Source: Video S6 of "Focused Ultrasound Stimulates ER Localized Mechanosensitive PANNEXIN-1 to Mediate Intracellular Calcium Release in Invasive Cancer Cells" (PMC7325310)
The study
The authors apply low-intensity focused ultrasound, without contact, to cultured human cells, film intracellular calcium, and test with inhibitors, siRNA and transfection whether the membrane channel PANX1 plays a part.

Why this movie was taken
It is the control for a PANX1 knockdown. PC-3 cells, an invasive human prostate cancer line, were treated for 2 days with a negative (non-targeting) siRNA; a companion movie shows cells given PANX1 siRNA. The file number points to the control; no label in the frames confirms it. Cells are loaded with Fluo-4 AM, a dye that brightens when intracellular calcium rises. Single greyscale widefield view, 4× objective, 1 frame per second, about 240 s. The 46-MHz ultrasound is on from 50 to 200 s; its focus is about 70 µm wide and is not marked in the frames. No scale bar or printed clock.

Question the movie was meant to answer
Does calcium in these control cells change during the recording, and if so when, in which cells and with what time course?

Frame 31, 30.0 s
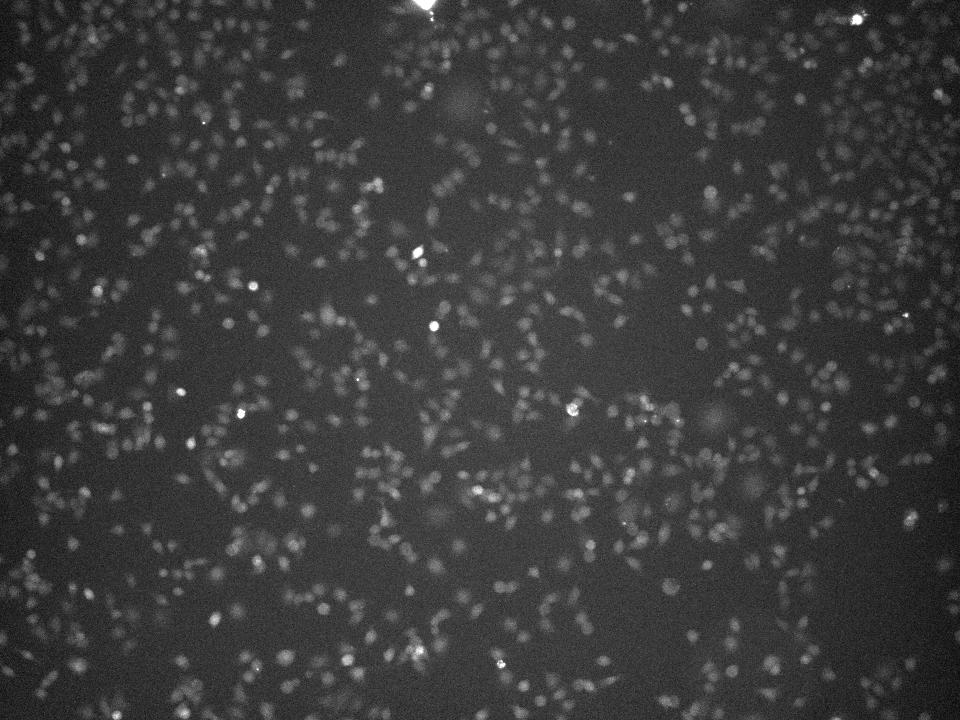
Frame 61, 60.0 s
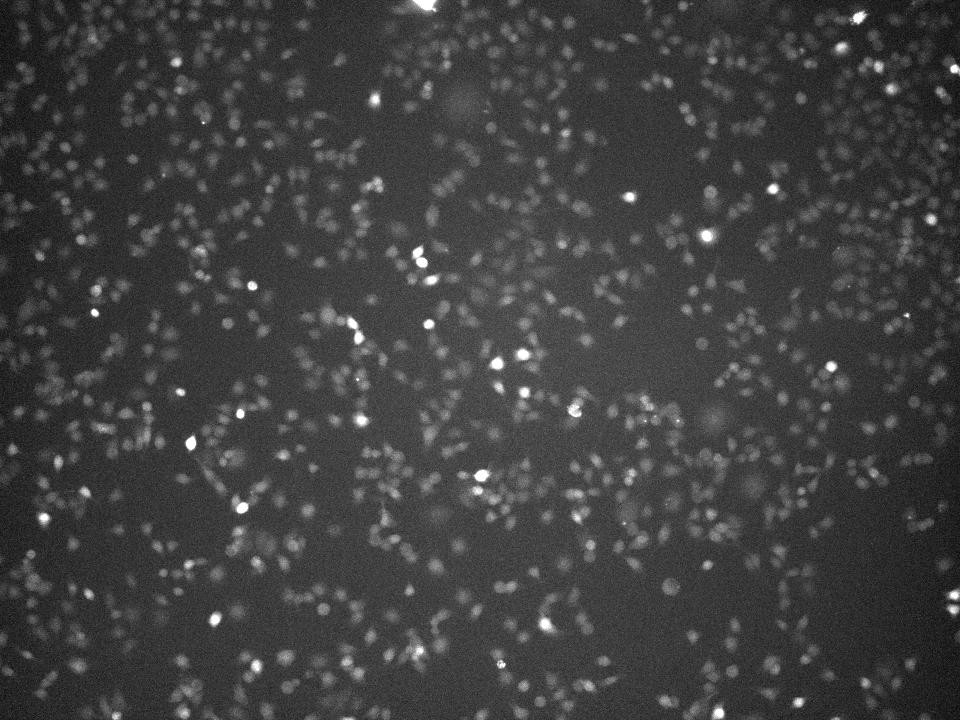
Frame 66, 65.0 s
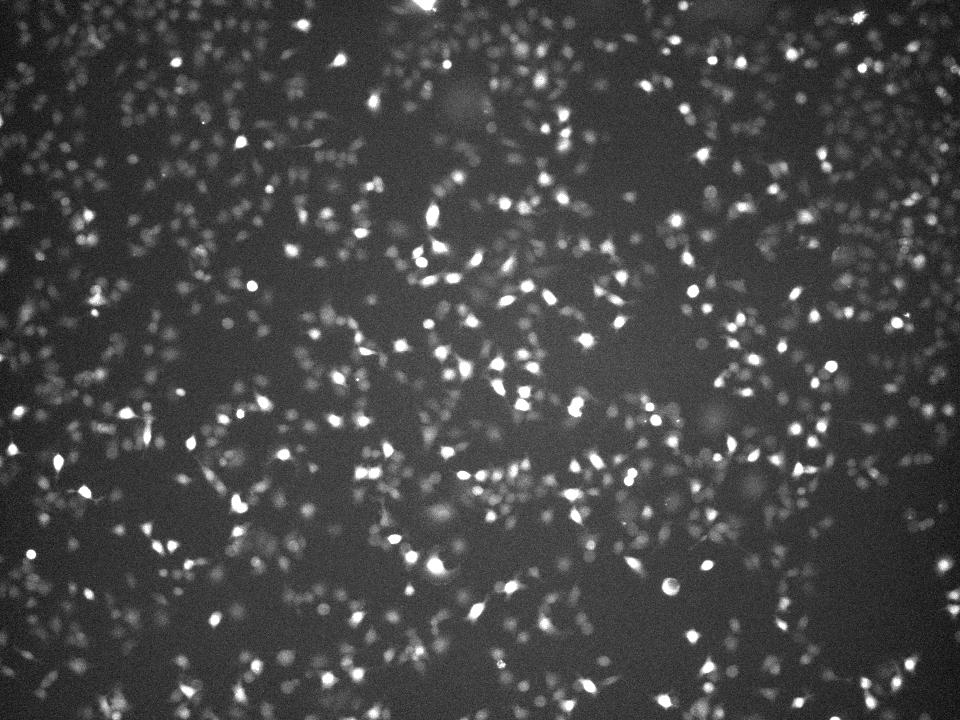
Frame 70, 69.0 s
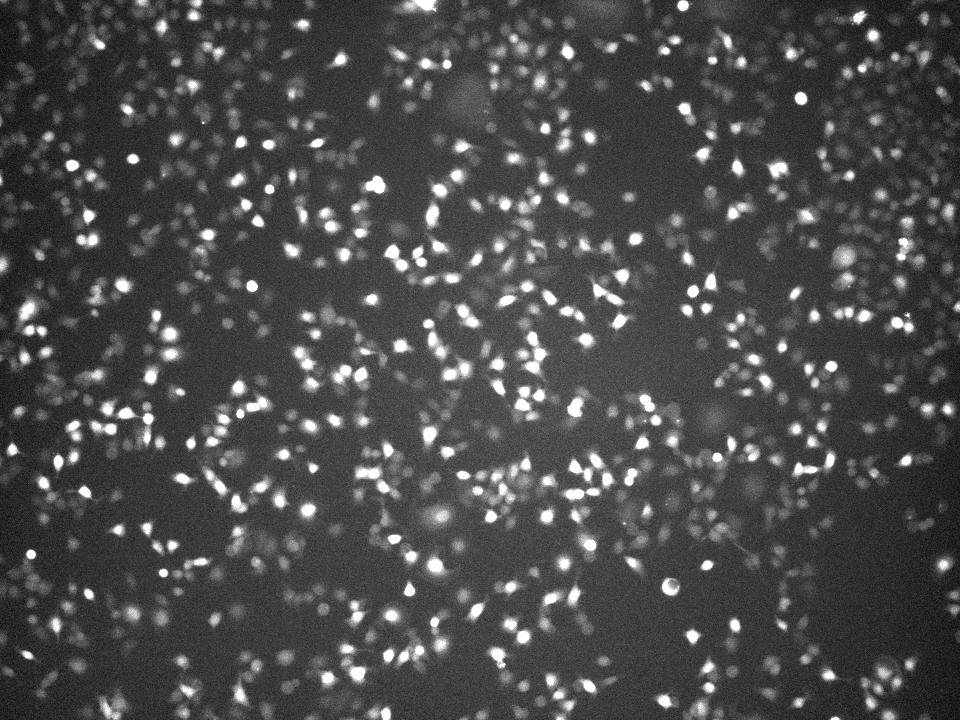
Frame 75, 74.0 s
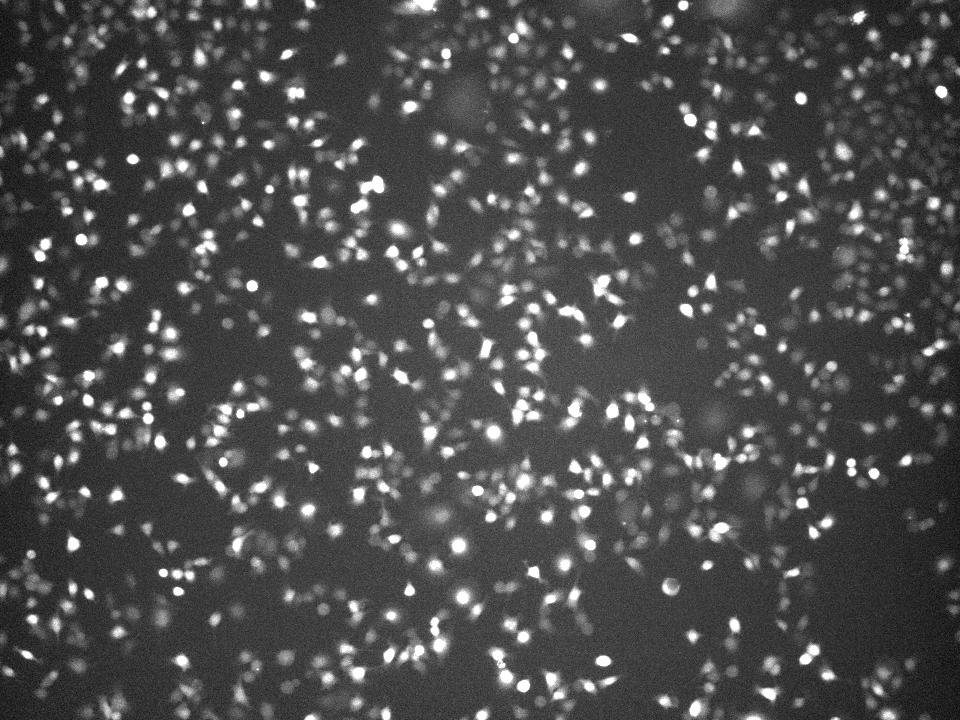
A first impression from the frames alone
The first cells to respond look like the last to fall silent: a standing hierarchy of excitability. Seen: the two cells that fired without stimulation (near 24 s and 35 s) are among the first responders at 59-60 s, are bright again around 185-189 s, and both are bright at 205 s, after shutdown. Several other cells bright at 60-61 s (isolated cells right of the upper centre, a group just right of centre) reappear at 185-192 s, when only about 5-6% of cells are active. One of them makes the rare late rise near 230 s. Inference: ultrasound may raise a shared drive in cells that already differ in threshold, for example in IP3 receptor, P2 receptor or PANX1 level. The thinning before 200 s would then be the high-threshold cells dropping out first. The notes treat early recruitment and late persistence separately. Caveat: frequent firers are more likely to be caught at any given moment.

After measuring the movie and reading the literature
Cells answering ultrasound first also pulse most often
In three films of prostate cancer cells exposed to ultrasound, cells whose calcium rises first tend to pulse faster and are more often active minutes later, a link that position in the dish does not explain, and which suggests, without proving, that cells differ in excitability.

Two limits come first. No dish was stimulated twice, so a 'standing' rank order cannot be tested; and no receptor or channel was stained, so the cause is open.

What is seen is solid. When ultrasound is switched on, 789 of 856 PC-3 cells in this control dish raise their calcium, but not together or equally often. The two spontaneously active cells named by the reader both respond at 59 s, tied eighth, then pulse seven and ten times; one rises again at 225 s. Of 62 cells bright at 60-61 s, 27 are bright again at 185-192 s, against about 7 expected. Early response goes with more late rises (rho -0.52). This survives control of baseline, position and density, local shuffling and isolated cells, while simulated identical cells sharing one drive give zero. Untreated and scrambled-peptide PC-3 movies agree (-0.55, -0.51), so 3 of 3 control movies do. It is weaker with a PANX1 inhibitor, and untestable in knockdown or HEK cells.

What is ranked is chiefly speed. In all three movies early cells have shorter first intervals; here the median runs from 27 s in the earliest quartile to 51 s in the latest, and 295 cells fire once. Early cells more often fire after switch-off, though only 10 of 107 do here.

Several measurements cut the claim down. Given pulse interval, early cells last only slightly longer (-0.08 to -0.27). Late starters drop out sooner here but not in the other dishes. Spontaneous cells are among the first tenth in only 4 of 13 cases over three movies. First responders sit somewhat centrally in two movies, so position contributes, though it does not remove the link.

The best reading is a graded difference in excitability under a shared drive, probably extracellular ATP; that is inferred from the paper's apyrase and P2-blocker figure.

The source paper plots latency against distance and shows oscillating, double and single responses separately. Its traces are labelled as first responders, with no comparison to later cells. By our count they represent the fast early group.

The principle is known: HeLa cells have reproducible latencies and frequencies with histamine, and islets have partly persistent first responders. New is the link between latency, interval and late firing under ultrasound, in open papers searched. Repeating the stimulus on one dish would decide whether the order stands.

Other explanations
1. Chance: frequent firers are simply caught more often, with no link to latency (about 2%). Latency predicts late firing; shuffles and the identical-cell null do not reproduce it. The null used one 18 s dead time and no spatial structure.
2. Position: cells near the focus or an ATP source respond first and longest (about 15% as main cause; some contribution is likely). For: latency has a radial trend (rho 0.13-0.29), neighbours correlate (0.06-0.28), and the first 10% are more central than random in S1 (rms radius 270 px; random range 320-360) and S3 (290; 299-343), and at the lower edge here (318; 317-362). Against: controlling distance leaves -0.52 to -0.55; local residuals leave -0.39 to -0.56. Differences finer than ~90 px are not excluded.
3. Detection or dye loading: brighter cells cross threshold sooner (about 3%). Baseline vs latency is -0.06 to -0.14; three thresholds give the same sign (-0.40 to -0.59).
4. Truncation: late starters have less time. The fixed 150-200 s window and early-starter subset (-0.34 to -0.45) argue against.
5. Pre-stimulus restlessness marks early cells: small fluctuations do not predict latency (-0.01 to 0.03) and overt spontaneous cells are early in 4 of 13 cases.

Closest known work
Nearest: PMC3903530 (opened), HeLa cells with histamine. It states that individual cells show characteristic, reproducible responses in amplitude, frequency and latency ('fingerprints'), shows that patterns reproduce on repeat stimulation, and ties frequency to PLC-beta4. Same: cell-specific calcium habits under a uniform stimulus. Differs: agonist, not ultrasound; the passages read do not correlate latency with frequency; histamine sensitivity did not account for its variability, which cautions against a one-threshold reading here.
PMC9506623 (opened): islet first responders (earliest 10%), more excitable and largely retained on re-stimulation; last responders not, and no overall rank correlation between exposures, which warns against 'standing'. Coupled beta cells.
PMC4836367 (opened): endothelial cells with fixed agonist sensitivities; sensitive cells start first and recruit others. Clustered.
PMC5545605 (opened): same ultrasound assay, three patterns, latency against distance only.
PMC7290496 (opened): ultrasound oscillations in HIT-T15 cells; no latency ranking in passages read.
PMC5646906 (opened): spike-timing model; passage not on this. PMC5199124 (abstract only): distinct cell states in ATP responses.
Left as new: in ultrasound-stimulated PC-3 cells, latency, pulse interval and late firing are linked within one exposure.

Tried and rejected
Not explanations: drift, duplicate frames, clipping; thresholds, overlapping cells, tile shuffles; radial distance and late starts; identical cells under one drive.
Went against the finding: earlier dropout of late starters is not repeated in S1 or S3; spontaneous cells are first-decile in only 4 of 13 cases; latency-last event given interval is weak, -0.08 to -0.27; latency-late link within cells of three or more events, given interval, is only -0.13 to -0.24; pre-stimulus noise does not predict latency; first responders are somewhat central in S1 and S3; in 10PX1 the mid and late counts of early starters are unrelated (0.03).
Set aside: aligned-window correlation (-0.80 here), inflated because the drive fades; interval-matched dropout (early vs late starters 0.18 vs 0.60, 0.27 vs 0.42, 0.02 vs 0.00 here; small in S1 and S3), since short-interval bins include doubtful double detections.

